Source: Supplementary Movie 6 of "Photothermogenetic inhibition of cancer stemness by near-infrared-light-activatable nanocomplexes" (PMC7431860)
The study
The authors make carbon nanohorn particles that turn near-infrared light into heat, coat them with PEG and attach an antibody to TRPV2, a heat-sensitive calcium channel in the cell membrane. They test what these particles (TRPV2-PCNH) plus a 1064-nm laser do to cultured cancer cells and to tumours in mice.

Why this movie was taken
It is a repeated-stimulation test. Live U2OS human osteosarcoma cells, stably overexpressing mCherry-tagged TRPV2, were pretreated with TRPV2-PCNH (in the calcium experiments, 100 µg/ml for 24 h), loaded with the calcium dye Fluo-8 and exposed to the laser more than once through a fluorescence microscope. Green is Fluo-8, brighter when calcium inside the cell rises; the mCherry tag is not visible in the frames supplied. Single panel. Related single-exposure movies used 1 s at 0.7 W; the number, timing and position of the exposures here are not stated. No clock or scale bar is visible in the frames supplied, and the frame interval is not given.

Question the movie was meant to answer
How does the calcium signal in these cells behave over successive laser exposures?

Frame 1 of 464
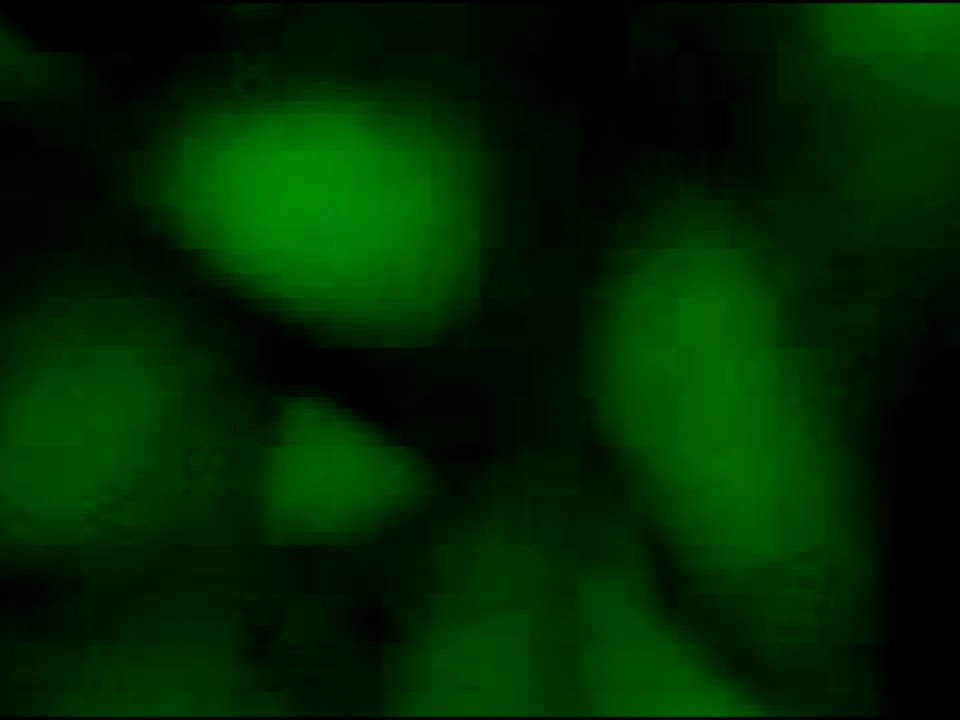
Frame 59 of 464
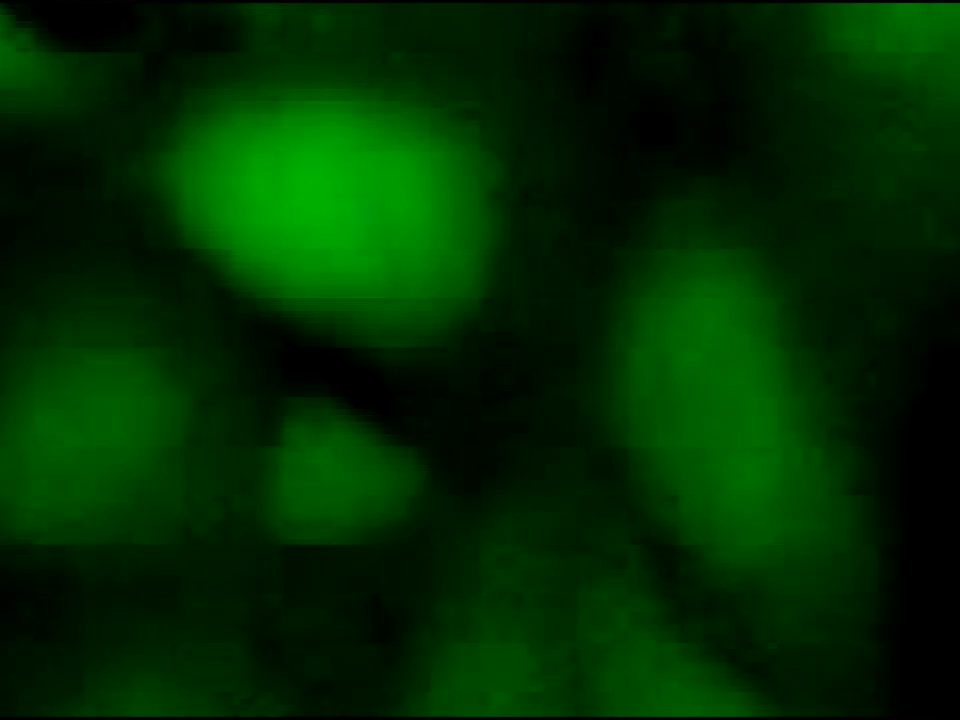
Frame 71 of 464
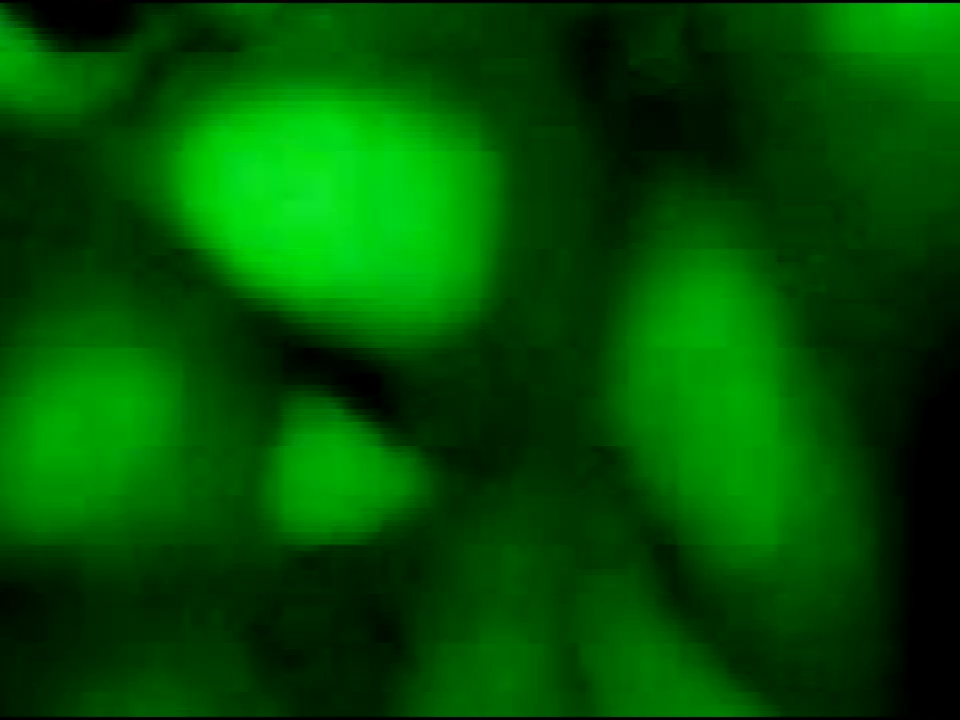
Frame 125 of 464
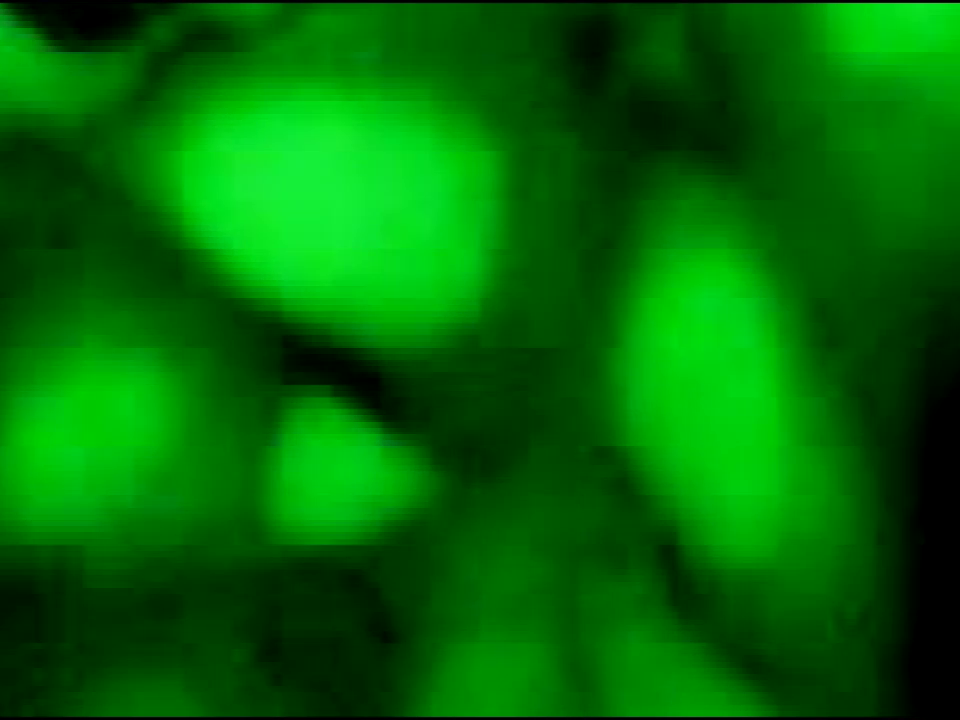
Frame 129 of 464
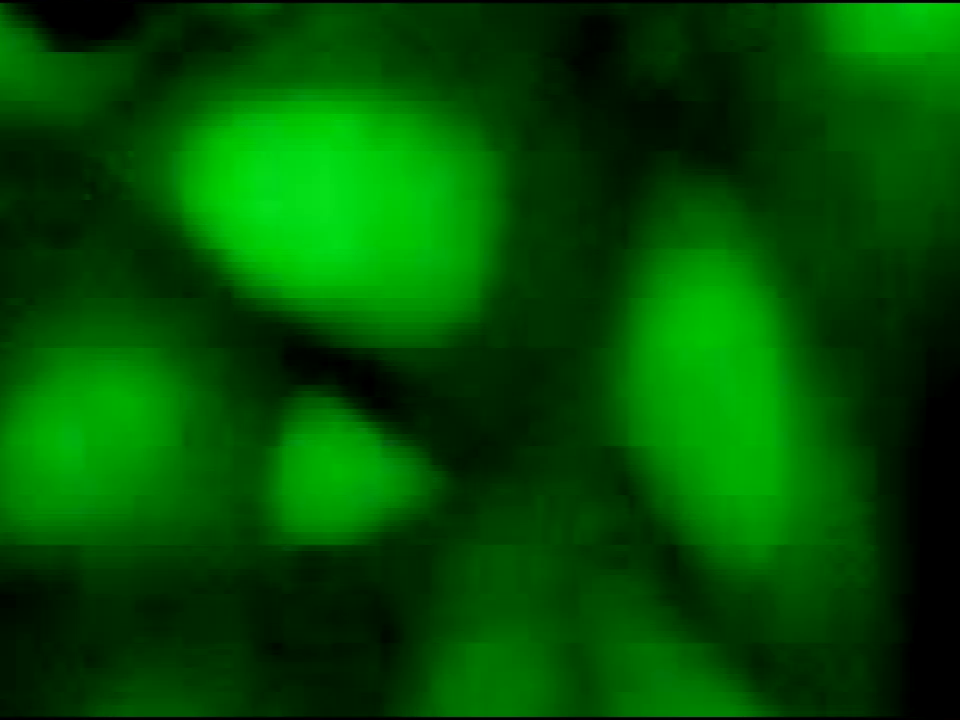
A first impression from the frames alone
The first calcium rise has a cell-specific delay after the laser-linked dip and follows position. Seen: the shared dip comes at about frames 46-47, but the rise begins at about frames 52-59 at the upper left and only at about frame 64 at the lower edge. Known: heat crosses a cell in water within milliseconds, and a channel heated past threshold should open quickly. Inference: delays of about 6 to 18 frames suggest that local temperature builds gradually to a threshold, set by beam position, nanohorn load or TRPV2 level. A slower step, such as store release or a signal passed between cells, is also possible. Position and delay are confounded in a single field.

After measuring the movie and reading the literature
Cells' calcium rises differ clearly in steepness
When a laser first heats these cells, calcium rises faster in some cells than in others, so the slow ones look late, but in this compressed movie a true delay of a few frames can be neither shown nor excluded for the cells at the lower edge.

The first reader saw a calcium rise that starts at the upper left and reaches the lower edge later. The order is in the pixels. Whether it is a delay is not established.

The laser is on from about frame 46 to 70. This is inferred: the dimming at 45-47 and the brightening at 70-71 match steps in control cells that give no calcium rise. Dimming of fluo-4 by heat is known. As related exposures last 1 s, 25 frames are about 1 s.

Each region dims, then climbs. Return to the old brightness runs from frame 52.5 to 63.4 over nine regions. This order follows response size (-0.90) and vertical position (0.83), which are confounded in one field. A weak riser needs longer to climb out of the dimming, so the measure mixes steepness with onset.

I tried to separate the two, and the test has limited power. On a fixed window, three of eight regions fit the left-hand cell's time course with shifts of 0.25 frame or less. Two lower-edge regions cannot be placed within about 3-5 frames; their sign changes with reference and haze correction. The lower-left leans 4-7 frames late, with an interval touching zero. The upper-left and rounded cells are steeper or earlier and share nobody's shape. Injected delays of 4 frames are detected only at moderate signal strength. An earlier fit that looked cleaner proved unstable.

Gradual heating remains possible. In two controls dimming develops over 8-10 frames, about when most rises begin. Against it, Movie 4's silent neighbour dims in one image and nearly levels off, and lower-left dims as much as fast cells. Temperature at the particles is unknown.

Passage between cells is not favoured but not excluded: the elongated cell brightens almost together, unlike the slow wave that the same method finds in Movie 4, yet gap-junction spread can be nearly instantaneous.

My best reading is a near-common start with different steepness, at about 55%. What makes the steepness differ is untested. The paper gives this field only as stills and one mean value per half-cycle. Equal latency with unequal amplitude is already reported in laser-heated neurons, so little is new. The claim covers nine regions in one field, in a compressed recording with repeated images, unknown black level and haze.

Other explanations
1. Gradual heating to a threshold (20%). For: in Movies 1 and 3 the dimming takes about 8-10 frames to develop (Movie 3: 1.00 at frame 24, 0.98 at 33, 0.971 at 48), which overlaps the 4-SD onsets at 51-56; dimming is slightly weaker at the two lower-edge regions (0.844-0.847). Against: lower-left dims as much as the fast cells (0.809); Movie 4's non-responding neighbour drops to 0.96 in one image and then changes by about 1%; the hit process there brightens in that same image. Temperature at the particles was not measured.
2. Signal passed between cells (15%). For: the paper reports spread in Movie 5; gap-junction spread can be almost instantaneous; distance from upper-left correlates at 0.65. Against: along the elongated cell half-rise is 62.1-63.5, no clear sweep, whereas Movie 4 runs from 36.9 to 102.2 over 70 bins; the far upper-right is early. No blocker test exists.
3. Display and haze (10% as main cause; some contribution certain). A centre gap goes from 6 to 29, dark areas at the lower edge rise by 5-9 grey levels, and subtracting them changes the sign of the lower-edge shift. Haze could also make time courses look alike.
4. Store release or slow channel sensitisation may shape the common convex rise; untested, and does not by itself explain the order.

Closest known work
Nearest: PMC9393153 (opened at passages). Laser-heated neurons; heated and unheated cell halves have equal latency but different amplitude (n=6). Same: amplitude differs without a detectable latency difference. Differs: neurons, within one cell, no particles. Left as new: only that several TRPV2-PCNH cancer cells in one field may do likewise.
PMC11469046 (opened at passages): photothermal calcium release; neighbours delayed by seconds to tens of seconds (ATP), or almost instantaneous (gap junctions). Differs: one cell targeted, lysosomal capsules.
PMC9371657 (opened at passages): local heating in under 100 ms, fluo-4 dimming with heat, graded temperature in one field. Differs: ryanodine receptors, no particles.
PMC5768725 (opened at passages): CuS-TRPV1 switch, calcium within seconds; no per-cell order in the passage read.
PMC11875310 (opened at passages): preprint on use-dependent rodent TRPV2 heat response; it says human TRPV2 is heat-insensitive. It cites Liu and Qin 2016, which I did not open.

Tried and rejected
Scaled-copy fit of a check: withdrawn for the weak cells, because dropped samples made negative shifts degenerate; replaced by a fixed window with injected delays. Distance from field centre (rho -0.08 and 0.02) and from upper-left (0.65, p 0.058). Per-pixel onset against dip: 0.46, pixels not independent, black level biases both. Free power-law onsets: spread about 5-6 frames with lower-left latest in every version; the order leans the first reader's way, but t0 moves by up to about 6 frames with the exponent. Later exposures as thermometer: confounded with calcium decline. Movie 2 dip map: edge pixels show drift, so bright-cell means were used.

